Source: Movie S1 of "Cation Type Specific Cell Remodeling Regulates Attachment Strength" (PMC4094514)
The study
The authors apply fluid shear to spread, adherent cells on fibronectin or type I collagen and test how magnesium and calcium in the buffer, and the integrins used, affect how strongly cells attach and how they behave under force. Most measurements use a spinning disc and cells fixed afterwards.

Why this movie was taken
It follows live cells during shear, in a parallel-plate flow chamber (channel 2 mm wide, 80 µm high) fed by a syringe pump. Cells are on fibronectin, in PBS with magnesium (0.5 mM in the standard buffer) but no calcium, under about 400 dynes/cm². The caption does not name the cells; the text around it points to NIH 3T3 mouse fibroblasts. It is a single panel of transmitted-light imaging at 10x; no fluorescent marker is described, and bright or dark tones are optical contrast only. Imaging lasted 5 min during shear; frame interval, scale bar and flow direction are not given. A companion movie uses buffer with both magnesium and calcium.

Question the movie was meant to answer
What happens to the shape, orientation and attachment of individual cells while shear is applied with magnesium as the only added divalent cation?

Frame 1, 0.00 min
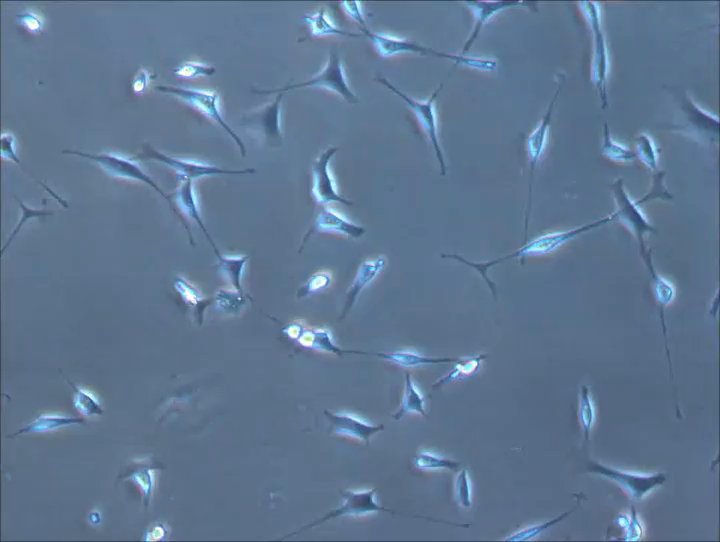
These fibroblasts, probably NIH 3T3, hold onto fibronectin through integrins, which clasp the matrix outside and connect through talin and vinculin to contractile actin inside. A divalent cation sits in the integrin's ligand-binding site. From other work, magnesium there supports strong binding, while calcium can tune or restrain it. With magnesium alone, fibronectin-binding integrins such as α5β1 may therefore be biased toward their active state, but the cells also lack external calcium for calcium entry and cadherin contacts. Shear of 400 dynes/cm², well above usual arterial levels, would load a spread cell with roughly tens of nanonewtons, testing whether its adhesions hold, slip or remodel.

At the start, most cells are attached and polarized: spindle-shaped or three-pointed bodies pull between long, thin processes, with concave edges between the tips that suggest actomyosin tension anchored at a few sites. Their long axes point in many directions, so no common alignment to flow is evident. A few compact, very bright cells are thicker and rounder, so probably less spread and perhaps less firmly held. Cells are sparse, with some touching through their processes, so most must resist the fluid through their own matrix adhesions. One frame cannot show whether flow has already begun to act.

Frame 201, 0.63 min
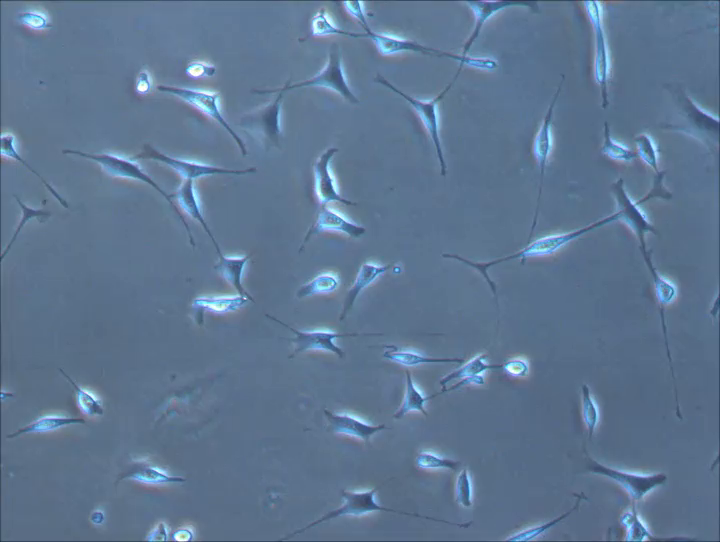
Flow has probably only just come on, and it sorts cells by how well they are anchored. In the first second a loose cell drifts by, covering more than twice as much ground in the second half-second as in the first; full shear would carry it across in a few milliseconds, so the flow is still building. Loosely held cells then move in that same direction. Two rounded cells on a spread fibroblast roll over it, jump downstream at about 0.07 min, and creep on for over 20 s as their tether lengthens, until they vanish between 0.45 and 0.46 min and leave the strand behind. The tether is probably a membrane tube or stretched process still held at its base. Another round cell stays tethered while creeping, and a few poorly spread cells swing or stretch downstream, as expected when some adhesions hold while others yield.

Most spread cells keep their shape, position and original orientation, so their integrin–fibronectin bonds are holding. The spindle cell downstream of the lost pair is an exception: its upstream process lets go near its neighbour, then shortens and curls over tens of seconds. That suggests release of stored tension, perhaps with actomyosin contraction, after an adhesion or cell contact failed.

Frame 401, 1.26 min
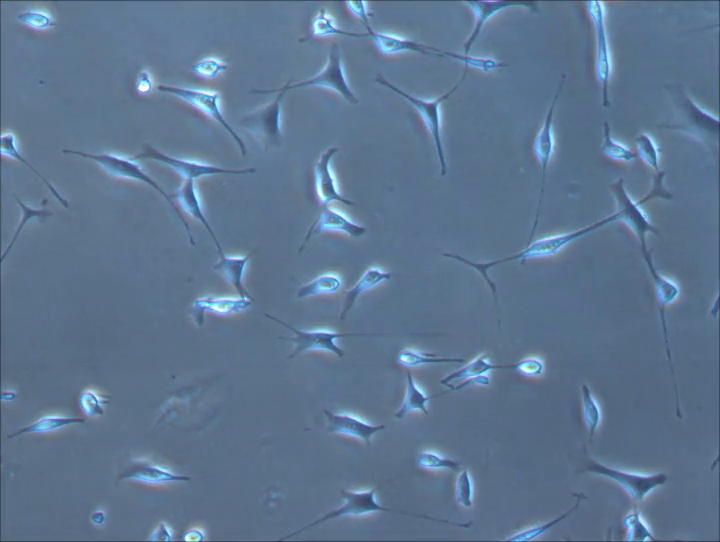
Failure is now happening at single processes, and loosely held material yields slowly, while most spread fibroblasts keep their shape and orientation. The spindle cell that had lost its upstream hold takes up the curled process within several seconds. By about 1.01 min it is a teardrop, round upstream and held by its downstream tail. Another cell near the upstream edge does much the same: its long upstream process goes between 0.98 and 1.01 min and the body becomes compact, yet stays attached. Upstream adhesions probably bear the tensile load, so once one slips, actomyosin and cortical tension can pull the process in against the flow.

A cell from beyond the upstream edge slides in from about 0.74 min with its long process leading, lies against a spread resident for a few seconds, and is gone by 0.87. The resident does not move, so its matrix adhesions outlast the extra drag.

The small sphere off one cell's tip creeps downstream for about 30 s before vanishing between 1.16 and 1.26 min. Free material would be swept off almost at once, so an unseen tether probably lengthened, then broke. The tethered round cell likewise creeps downstream but holds. Outlines as a whole show almost no realignment yet.

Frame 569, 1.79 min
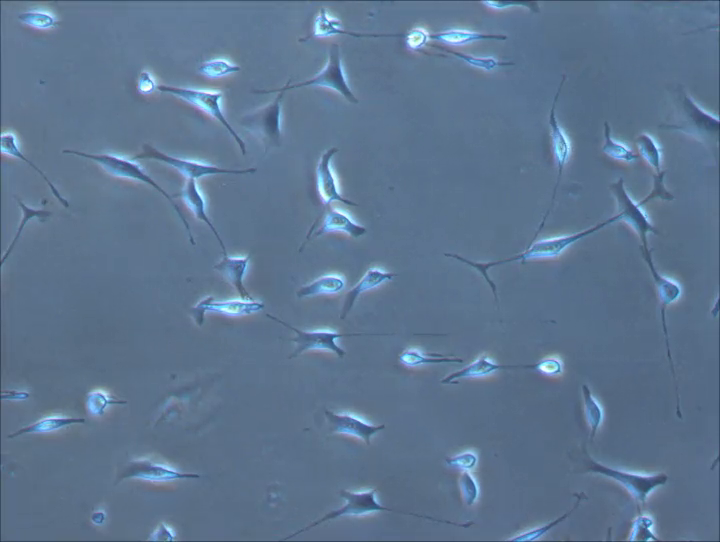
Detachment is now reaching well-spread cells, and released cells load others. The three-pointed cell lets go at 1.54 min but does not leave: it streams downstream on a long tether to its neighbour and lies across a crosswise spindle that was already bowing. By 1.56 the neighbour's process has given way and both are displaced to the edge of the field. The spindle holds about 5 s more; between 1.62 and 1.63 its far end lets go and it swings downstream about its other end, leaving the field by about 1.71. Collision and tethering therefore add load, though the spindle's earlier bowing shows it was already yielding.

The same happens in a linked group upstream. Between 1.73 and 1.76 min a cell hanging across the flow loses its hold, its partner rounds up and slips, and the group ends strung out downstream on a taut strand from one anchoring cell. A small spread cell releases near 1.70, collapses against the cells downstream, and is lost with one of them by 1.72.

Partial failure continues: a compact cell slides downstream to lodge against its neighbour, the tethered round cell drifts on, and another crosswise spindle begins to bow with both ends held. Cell outlines are now more aligned with the flow.

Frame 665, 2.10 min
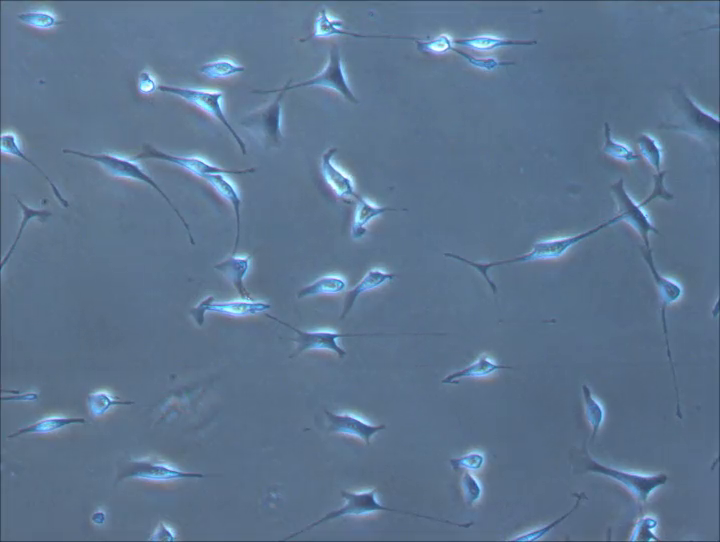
Adhesion failure continues, and how each cell fails depends on where its remaining anchors lie. The bowed crosswise spindle is gone within about 3 s, yet the neighbour touching its lower end stays put, so that contact did not spread the failure. The tethered round cell drifts faster, then disappears at about 1.86 min, leaving a short stub on its unmoved host: the strand probably broke or recoiled, while the host's integrin adhesions held. The displaced neighbour of the lost three-pointed cell is swept off at 2.06, and the teardrop, which had lost its upstream hold, goes between 2.07 and 2.09.

Others yield without leaving. A spindle on the upstream side bows abruptly against its neighbour at 1.87 min, its far end still held. In the last few seconds, one of a touching pair loses its upstream grip and pivots downstream, apparently caught by its partner. The chain of three cells instead creeps steadily downstream, consistent with viscous stretching or slow adhesion slip. Most remaining cells keep their place, but some change slowly: a cell whose upstream foot stays fixed lengthens downstream, as creep or active remodelling would produce.

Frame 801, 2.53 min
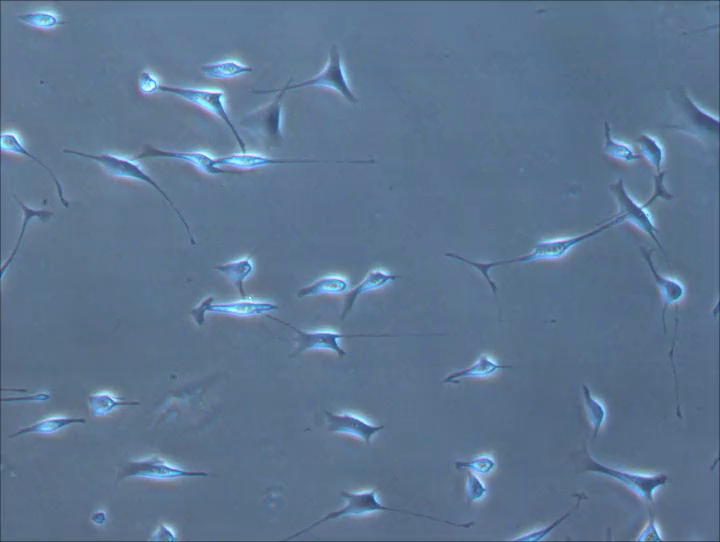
Shared load is now pulling linked fibroblasts off together. The creeping chain of three slides faster downstream through 2.24 min, bunching up while its strand to the upstream cell lengthens. By 2.31 min the whole group is gone, including that anchoring cell. The creep was therefore probably a strand stretching until the anchor's adhesions failed, though the last step falls between frames. A touching pair in midfield also vanishes within about 4 s.

The bowed upstream spindle shows the opposite outcome. Its far end releases between 2.29 and 2.30 min and the cell swings into line with the flow, its process trailing straight. Its remaining hold, beside or on its neighbour, then bears the drag to 2.53 min. This is passive alignment, far too fast for remodelling. In the downstream cluster, a long, thin, beaded strand begins to peel away from the compact cell it ran beside, at about 2.51 min, exposing that cell's own short process. The strand's far tip still grips the substrate, and its near end probably belongs to the neighbouring spindle, so a side contact has failed before the distal adhesion. Most other cells hold their orientation.

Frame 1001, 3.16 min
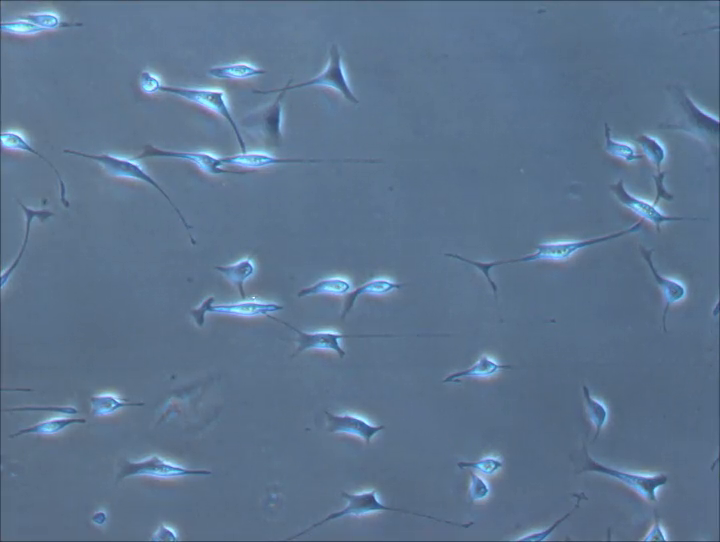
Adhesions and processes are still giving way one at a time, but every cell resident at 2.53 min remains, so losses have slowed, perhaps because the weaker cells have gone.

The crosswise beaded strand comes free of the compact cell and bows downstream by 2.54 min, now clearly continuous with the spindle and held at both ends. It carries this load and stretches further for more than half a minute. Between 3.11 and 3.12 its distal foot lets go, leaving no visible mark, and the spindle's process trails straight downstream as the body turns. Here the distal adhesion failed before the thin shaft did; nearby adhesions and cell contacts probably keep the spindle in place.

In midfield, another cell's body swings slowly toward the flow over about half a minute while its crosswise foot stays anchored. A few compact cells creep slightly downstream. At about 3.01 min a cell from upstream comes to rest beside a resident that holds, so arriving cells do load others. Alignment thus comes both by sudden swings after a lost hold and by slower turning of cells still attached.

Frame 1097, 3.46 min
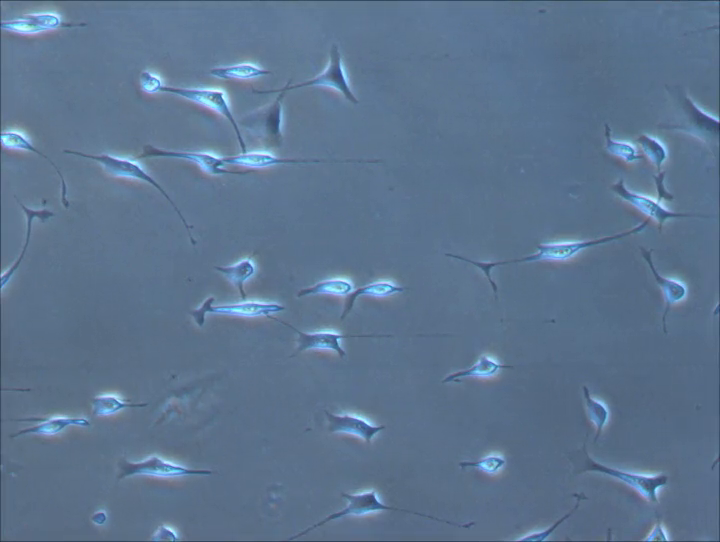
Most fibroblasts still hold by their existing adhesions, while losses remain few and local. One of a touching pair of compact cells lets go first of its partner: at 3.18 min it is a separate, bright, rounded ball, as expected when spread adhesions release and cortical tension takes over, and about half a second later it is gone. Its neighbour stays with only a slight downstream shift, so the contact was weaker than the neighbour's own hold on fibronectin and failure did not spread.

The long thin processes elsewhere persist. The three-pointed midfield fibroblast keeps its process continuous from body to distal foot, with neither end moving, and the strands trailing downstream from other cells also remain. Their adhesions and shafts are carrying the drag.

Toward the upstream edge, a long process from a cell beyond the field is drawn against a resident at about 3.40–3.41 min, and one of another pair creeps alongside its partner. Both suggest partial slip followed by support from a better-anchored cell. Orientation is otherwise nearly unchanged.

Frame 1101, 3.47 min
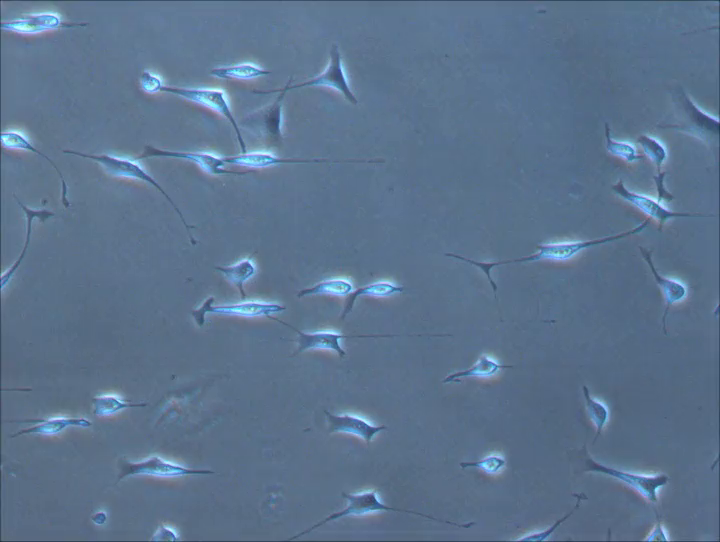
Over this interval of less than a second, the fibroblasts neither detach nor visibly slip: every cell keeps its place, outline and orientation, including the process recently drawn against a resident near the upstream edge. The remaining adhesions are carrying the drag, and so short a hold fits the pattern of stable periods broken by sudden local failures. It says nothing about adhesion strengthening, which would need longer observation.

The long thin processes in midfield also stay continuous and unmoved. Whether a process is held at its tip by integrins on fibronectin, or merely trails from its cell, cannot be told from its outline alone; a bend across the flow, as in the three-pointed cell's process, points to a gripped tip, while a straight downstream line needs no anchor beyond the cell.

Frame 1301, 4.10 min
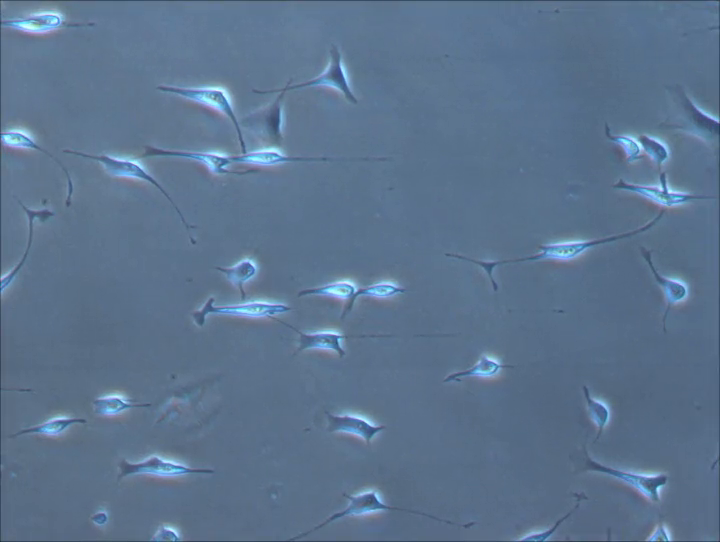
Adhesions are still failing one cell at a time, and lying along the flow does not guarantee survival. A small compact cell is gone by 3.50 min. A spindle parallel to the flow then disappears between 3.56 and 3.60; it had crept downstream by about its own length since the start while drawing out along the flow. Its hold had thus been slipping and re-forming, or stretching, before the last adhesions ruptured.

The round cell at a fibroblast's upstream tip also fails slowly: it draws into a bright oval and shifts off the tip by 3.79 min, hangs on past 4.00, and is gone by 4.08. Its host barely moves, so their contact was probably weaker than the host's integrin–fibronectin hold.

In the downstream cluster, an oblique cell swings into line with the flow by 3.51 min, while the tip of its neighbour's long process ends up displaced and curved, as if dragged along. Near the upstream edge, the long process from beyond the field slides off the resident it lay against, trails beside it, and is lost between 3.87 and 3.89 min; the resident stays. Most other fibroblasts keep their orientation.

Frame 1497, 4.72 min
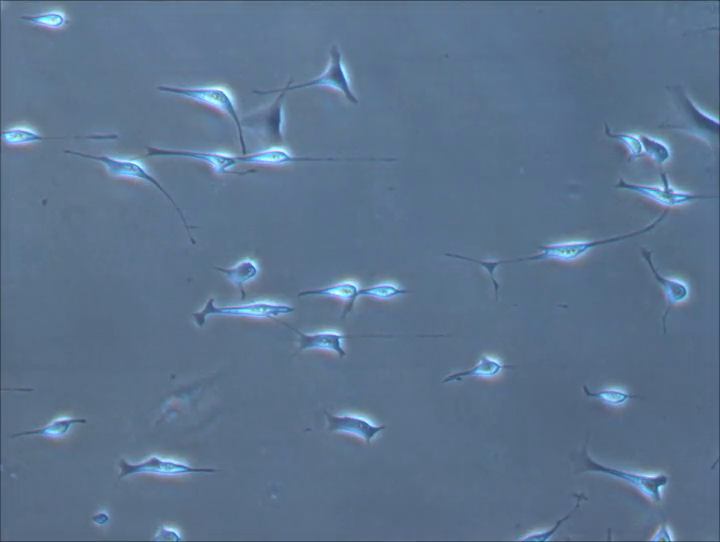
Adhesion failure has picked up again, with cells either swinging on a surviving anchor or leaving altogether. The cell that had come to rest beside an upstream resident is swept off by 4.17 min, and the resident holds. At the upstream edge, a fibroblast's curved process loses its distal hold at 4.20 and trails straight downstream through 4.72. A compact crosswise cell on the downstream side does the same at 4.65–4.66: its lower process lets go and the body pivots into line behind its upstream tip. Both are passive alignment, with drag turning a cell about its remaining adhesions.

A three-pointed fibroblast fails in two steps. At 4.31 min its upstream process lets go and the body becomes compact, while a straight strand with a bright bead at its end, probably the released process swung round, now trails downstream. The body and the distal foot of its crosswise process hold about 16 s longer, then the whole cell goes by 4.59.

The bowed process at the upstream edge shows why an anchor matters. At about 4.71 its cell body comes free, swings into line downstream of the foot, and under a second later cell and foot are gone. A small spindle is lost at nearly the same moment. Most other fibroblasts hold their orientation.

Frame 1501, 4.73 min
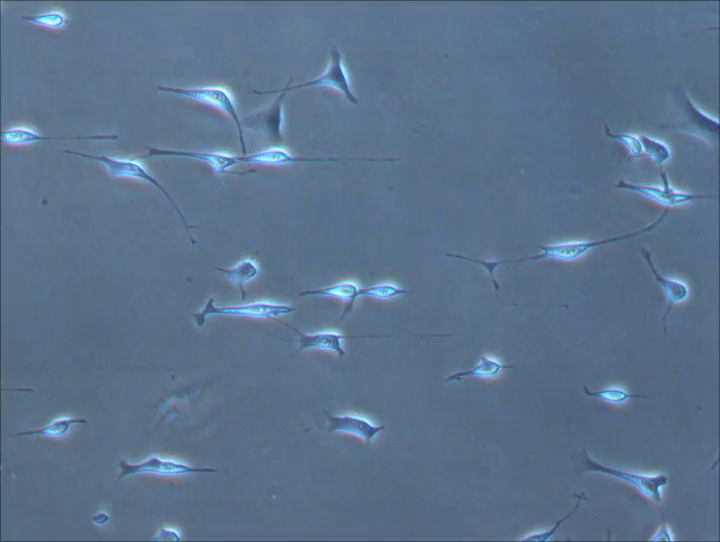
The fibroblasts hold through this interval of less than a second: none detaches, pivots or slips measurably, and the stretched processes keep their curves and contacts. The compact cell that has just swung into line stays behind its upstream tip, with a fine process trailing straight downstream. Its surviving anchor is therefore carrying the drag for now, though this is too short a time to show that the adhesion has strengthened.

The faint thread and specks next to the side branch of the three-pointed extension are not a new event: a fine thread has run from that branch since early in the movie, and the outer speck has trailed from it since about 1.73 min. They are probably a membrane tether or retraction fibre, with a bead or caught material on it, that has outlasted minutes of shear. So thin a structure feels little drag, so its survival says little about how strong its attachment is.

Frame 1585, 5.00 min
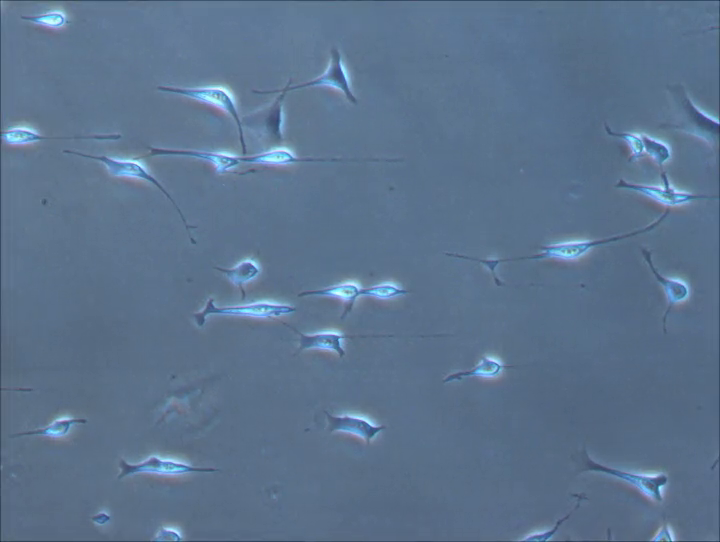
The cell that had just swung into line with the flow now loses its last anchor. By 4.81 min its body has crept slightly downstream and straightened behind its nearly fixed upstream tip, and by 4.83 it is gone, leaving no visible trace. Turning into the flow therefore only bought it about 10 s; a few integrin–fibronectin clusters probably carried all the drag and then ruptured together.

The three-pointed extension also yields at its side branch. Between 4.77 and 4.78 min that foot shortens, and the thread and speck shift downstream with it, ending as a beaded strand trailing from the foot. The strand is therefore joined to the cell and is not a remnant on the substrate.

The other fibroblasts hold to the end, but not as rigid bodies. Several are clearly longer along the flow than at the start, with upstream ends that have stayed in place, and some still creep. In magnesium alone, survivors combine firm upstream adhesion with slow elongation downstream. That elongation could be active remodelling or viscous creep, and it adds to the sudden passive swings of partly detached cells.

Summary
The fibroblasts are probably held on fibronectin by magnesium-occupied integrins coupled to actomyosin, and each cell shares the fluid drag among a few anchored tips. Flow seems to build up in the first second or so. Loosely held cells fail first: the rounded pair stretches a tether and is lost by 0.46 min. Well-spread cells follow, especially at 1.54–1.76 min, when a released three-pointed cell streams from its neighbour across a crosswise spindle, which swings loose at 1.63. A linked chain forms, creeps, then goes together with its anchoring cell by 2.31 min. Losses slow from 2.53 to 3.46 min, then resume, including a flow-parallel spindle by 3.60 min and a three-pointed cell by 4.59 min. By 5.00 min roughly half of the original cells remain. Failure usually runs from local slip or a lost process, through pivoting or creep, to abrupt release. Survivors are not static: several lengthen 1.5- to 2-fold downstream from nearly fixed upstream ends.

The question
Largely answered for this field. Under shear with magnesium as the only added divalent cation, cell outlines become aligned with the flow: an index that is 0 for no preference and 1 for full alignment rises from 0.02 to 0.34 by 3.16 min, then levels off near 0.36. Three things contribute. Cells that are lost tend to lie across the flow at the start. Partly detached cells swing into line (2.30, 3.51, 4.20 min), which is passive and does not ensure survival (3.60 and 4.83 min). Survivors also change: over 22 of them the index goes from 0.15 to 0.38, with 12 more aligned and 3 less, partly by slow elongation over minutes. Some keep their angle throughout (the three-pointed cell near the upper middle). In the companion movie with calcium, the index stays between about 0.08 and 0.15 while cells are also lost, but that is one sparse, softer field. The movies alone cannot assign the difference to integrin type or to calcium's role inside or outside the cell, since there is no adhesion marker and almost no time without flow. Lost cells leave between frames, so the rupture itself is unseen.

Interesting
1. Several survivors lengthen downstream while their upstream ends stay fixed, more slowly after about 3 min. This could be viscoelastic creep of the cell, or active protrusion and remodelling. I am confident of the lengthening, not of its cause. Stopping the flow would test for recoil; blebbistatin or an Arp2/3 inhibitor, with labelled actin, would test for active processes.

2. Thin strands outlast large loads: the one left on the midfield host after 0.46 min is still there at 5.00 min, and a beaded process held bowed from 2.54 until its foot let go at 3.12. They may be membrane tubes or actin-containing retraction fibres. I am confident of the persistence, but their makeup is a guess. A membrane dye with an F-actin reporter, plus latrunculin, would separate these.

3. Contacts may either spread failure or confine it: the linked chain goes together by 2.31 min and a cell strung across a spindle at 1.54 is followed by that spindle's release, yet other neighbours stay when a partner leaves (1.86 and 3.19 min). Contact strength relative to matrix hold could decide the outcome. I am moderately sure. Laser-cutting links under flow, with vinculin–GFP imaging, would test this.

